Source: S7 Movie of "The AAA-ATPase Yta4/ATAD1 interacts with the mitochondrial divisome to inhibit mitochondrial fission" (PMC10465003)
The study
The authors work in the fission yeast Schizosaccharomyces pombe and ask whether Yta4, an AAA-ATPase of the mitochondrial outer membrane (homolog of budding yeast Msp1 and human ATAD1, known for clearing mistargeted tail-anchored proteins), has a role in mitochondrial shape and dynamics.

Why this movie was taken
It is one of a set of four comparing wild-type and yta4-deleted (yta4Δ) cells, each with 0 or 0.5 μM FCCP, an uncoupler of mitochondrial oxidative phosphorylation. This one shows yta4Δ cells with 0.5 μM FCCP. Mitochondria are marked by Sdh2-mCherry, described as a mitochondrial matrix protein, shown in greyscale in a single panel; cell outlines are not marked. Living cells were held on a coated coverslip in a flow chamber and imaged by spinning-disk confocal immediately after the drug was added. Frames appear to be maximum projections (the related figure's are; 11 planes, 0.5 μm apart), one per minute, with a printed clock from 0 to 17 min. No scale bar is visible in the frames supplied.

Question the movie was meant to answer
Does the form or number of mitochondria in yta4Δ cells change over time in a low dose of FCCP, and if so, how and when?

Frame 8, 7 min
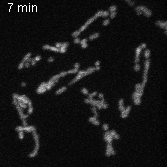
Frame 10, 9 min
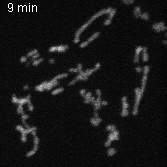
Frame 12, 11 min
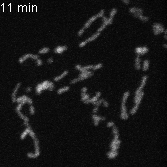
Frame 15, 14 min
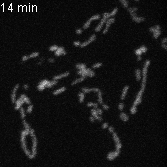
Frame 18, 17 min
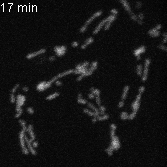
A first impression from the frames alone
Severed tubules contract into bright bodies within about a minute and loosen when reconnected, as if the network were under tension. Seen: in three places compaction closely follows a cut. In the upper-left cell the long tubule parts by frame 7, and the detached piece is a short bright body by frames 10-11. The central-left body rounds up at frame 12, when its thin extension becomes a free rod. The bend of the hooked mitochondrion becomes a bright bar at frame 12, when its arms separate. The reverse also appears: the upper-left line is almost continuous and drawn out at frame 13 and compact again at frame 14. The central-left body becomes a tapered teardrop when a strand reconnects it at frame 18. Established: fission yeast mitochondria are attached along microtubules. Inference: tubules may be held stretched by attachments at separate points, so a cut lets one side recoil and concentrates the marker. Compaction would then be a mechanical result of division rather than a separate stress response. This adds a possible order of events (cut, then compaction, with reversal on rejoining) to the clumping already noted.

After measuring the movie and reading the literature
Mitochondrial clumping does not reliably follow a cut
In this movie mitochondria gather into short bright bodies and also break, but only 8 of 38 breaks were followed within a minute by a clear brightening of the piece (7 of 38 by a clear dimming), so it does not show that stretched tubules generally snap back when cut.

The deciding experiments cannot be done on this movie: it has one-minute projections, no microtubule marker and no laser cuts. What can be tested is the order: does a cut come first, does the piece then contract, and does rejoining loosen it?

The bright bodies and the breaks are real. At 2 of 3 named sites a step in concentration coincides with the separation: the central-left body and the hook bend, both at frame 12. The central-left body also shrinks steadily once its extension parts at frame 10. These favour the first reader.

Other measurements do not. All three bodies were already bright at some time before their named cut. In the upper-left cell two tubules draw together and peak brightness reaches 208 at frame 5, against 210 at the break at frame 7. The detached piece then keeps its length for two minutes (25.6, 24.2, 24.6 px) and shortens only as signal is lost. The bend brightens at frames 5-7. Neither of the two named rejoinings loosened the body.

Across the movie, the brightest spot changed by a median of +1.6% at 38 splits against -1.3% in 129 quiet transitions (p=0.024, uncorrected). This small effect points toward the claim, but 8 splits brightened by more than 10% and 7 dimmed by as much, and the three matched movies gave no significant effect. Daughters did not shorten in the next minute here (n=16), though they did slightly in two control movies with 6 and 4 daughters. A synthetic 20% contraction would have given a 13% intensity rise.

The untreated wild-type movie is mixed. One looped body condenses with its upper neck intact, mostly before side pieces part; but the same body spreads when it rejoins its upper half at frame 8. This one body shows that condensation is not confined to FCCP or to cells lacking Yta4.

My reading, folding and bundling of tubules alongside fission, is itself an inference. It is preferred because it allows brightening before, during or after a break. A general rule of cut, recoil and reversal is not supported; fast local recoil at a minority of cuts is not excluded.

The source paper's text, Figs 2 and 3 and reviewer files report fragmentation, not this order. The nearest opened paper shows retraction of the S. pombe network after microtubule loss (PMC10112971). Recoil caused by fission would be new but is not established here.

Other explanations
1. Tension and recoil on severing: about 15% as main cause. For: B shrinking after parting at frame 10, B and C steps at frame 12, small S7 split effect, S4 loosening on rejoining at frame 8, and networks in dnm1Δ cells retracting on microtubule loss (PMC10112971). Against: A does not contract for 2 min, 0 of 2 named rejoinings loosen, 7 of 38 splits dim by over 10%, gap A varies 4.2, 7.8, 5.0, 9.8 px without steady widening. Recoil within seconds could be missed.
2. Compaction or loss of attachment first, then a thinned tubule breaks: about 10%. For: early brightening in A and C. Against: variable lead, n=3, and no test of direction.
3. FCCP- or yta4Δ-specific stress clumping: about 5%. For: S7 brightest-to-median ratio 2.2 to 2.6, S6 flat. Against: untreated WT S4 2.4 to 2.9, itself affected by a fixed spot and bright edge cell.
4. Artefact only (focus, overlap, correction): about 5%. No repeated frames; max 255 in frames 1 and 3-6 is isolated pixels. Cell A loses about a third of its corrected signal (470 to 303), which inflates its disk fraction.

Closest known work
Nearest: PMC10112971 (opened by keyword): the microtubule-attached network of dnm1Δ S. pombe retracts when microtubules are depolymerised. Same: a held-out network draws in. Differs: attachment loss, not fission, is the trigger. What would be new is recoil caused by fission itself, which is not established here.
PMC4457142 (opened by keyword): mmb1Δ mitochondria aggregate at cell ends; a tubule is drawn out of an aggregate along a microtubule in a kinesin-chimera strain. Differs: mutant, no cut.
PMC10998583 (opened by keyword): in mammalian cells tensile force drives fission and undivided tubules can retract to the body. Differs: force precedes fission; no recoil test after it. Cites Mahecic 2021, not opened.
PMC10465003 (source, opened): fragmentation only.

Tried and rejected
My first draft said compaction needs no cut, citing S4; withdrawn, because side pieces of that body also part and the same body loosens once on rejoining. Component mean as proof of recoil in B (rod leaves the mask at frame 12). Gap widening (most gaps followed only 1-2 frames). Disk fraction in cell A (total signal falls). Pooled daughters in controls (n=4-6 each) are too few to rule recoil in or out. One search for mitochondrial severing and recoil found no direct test.

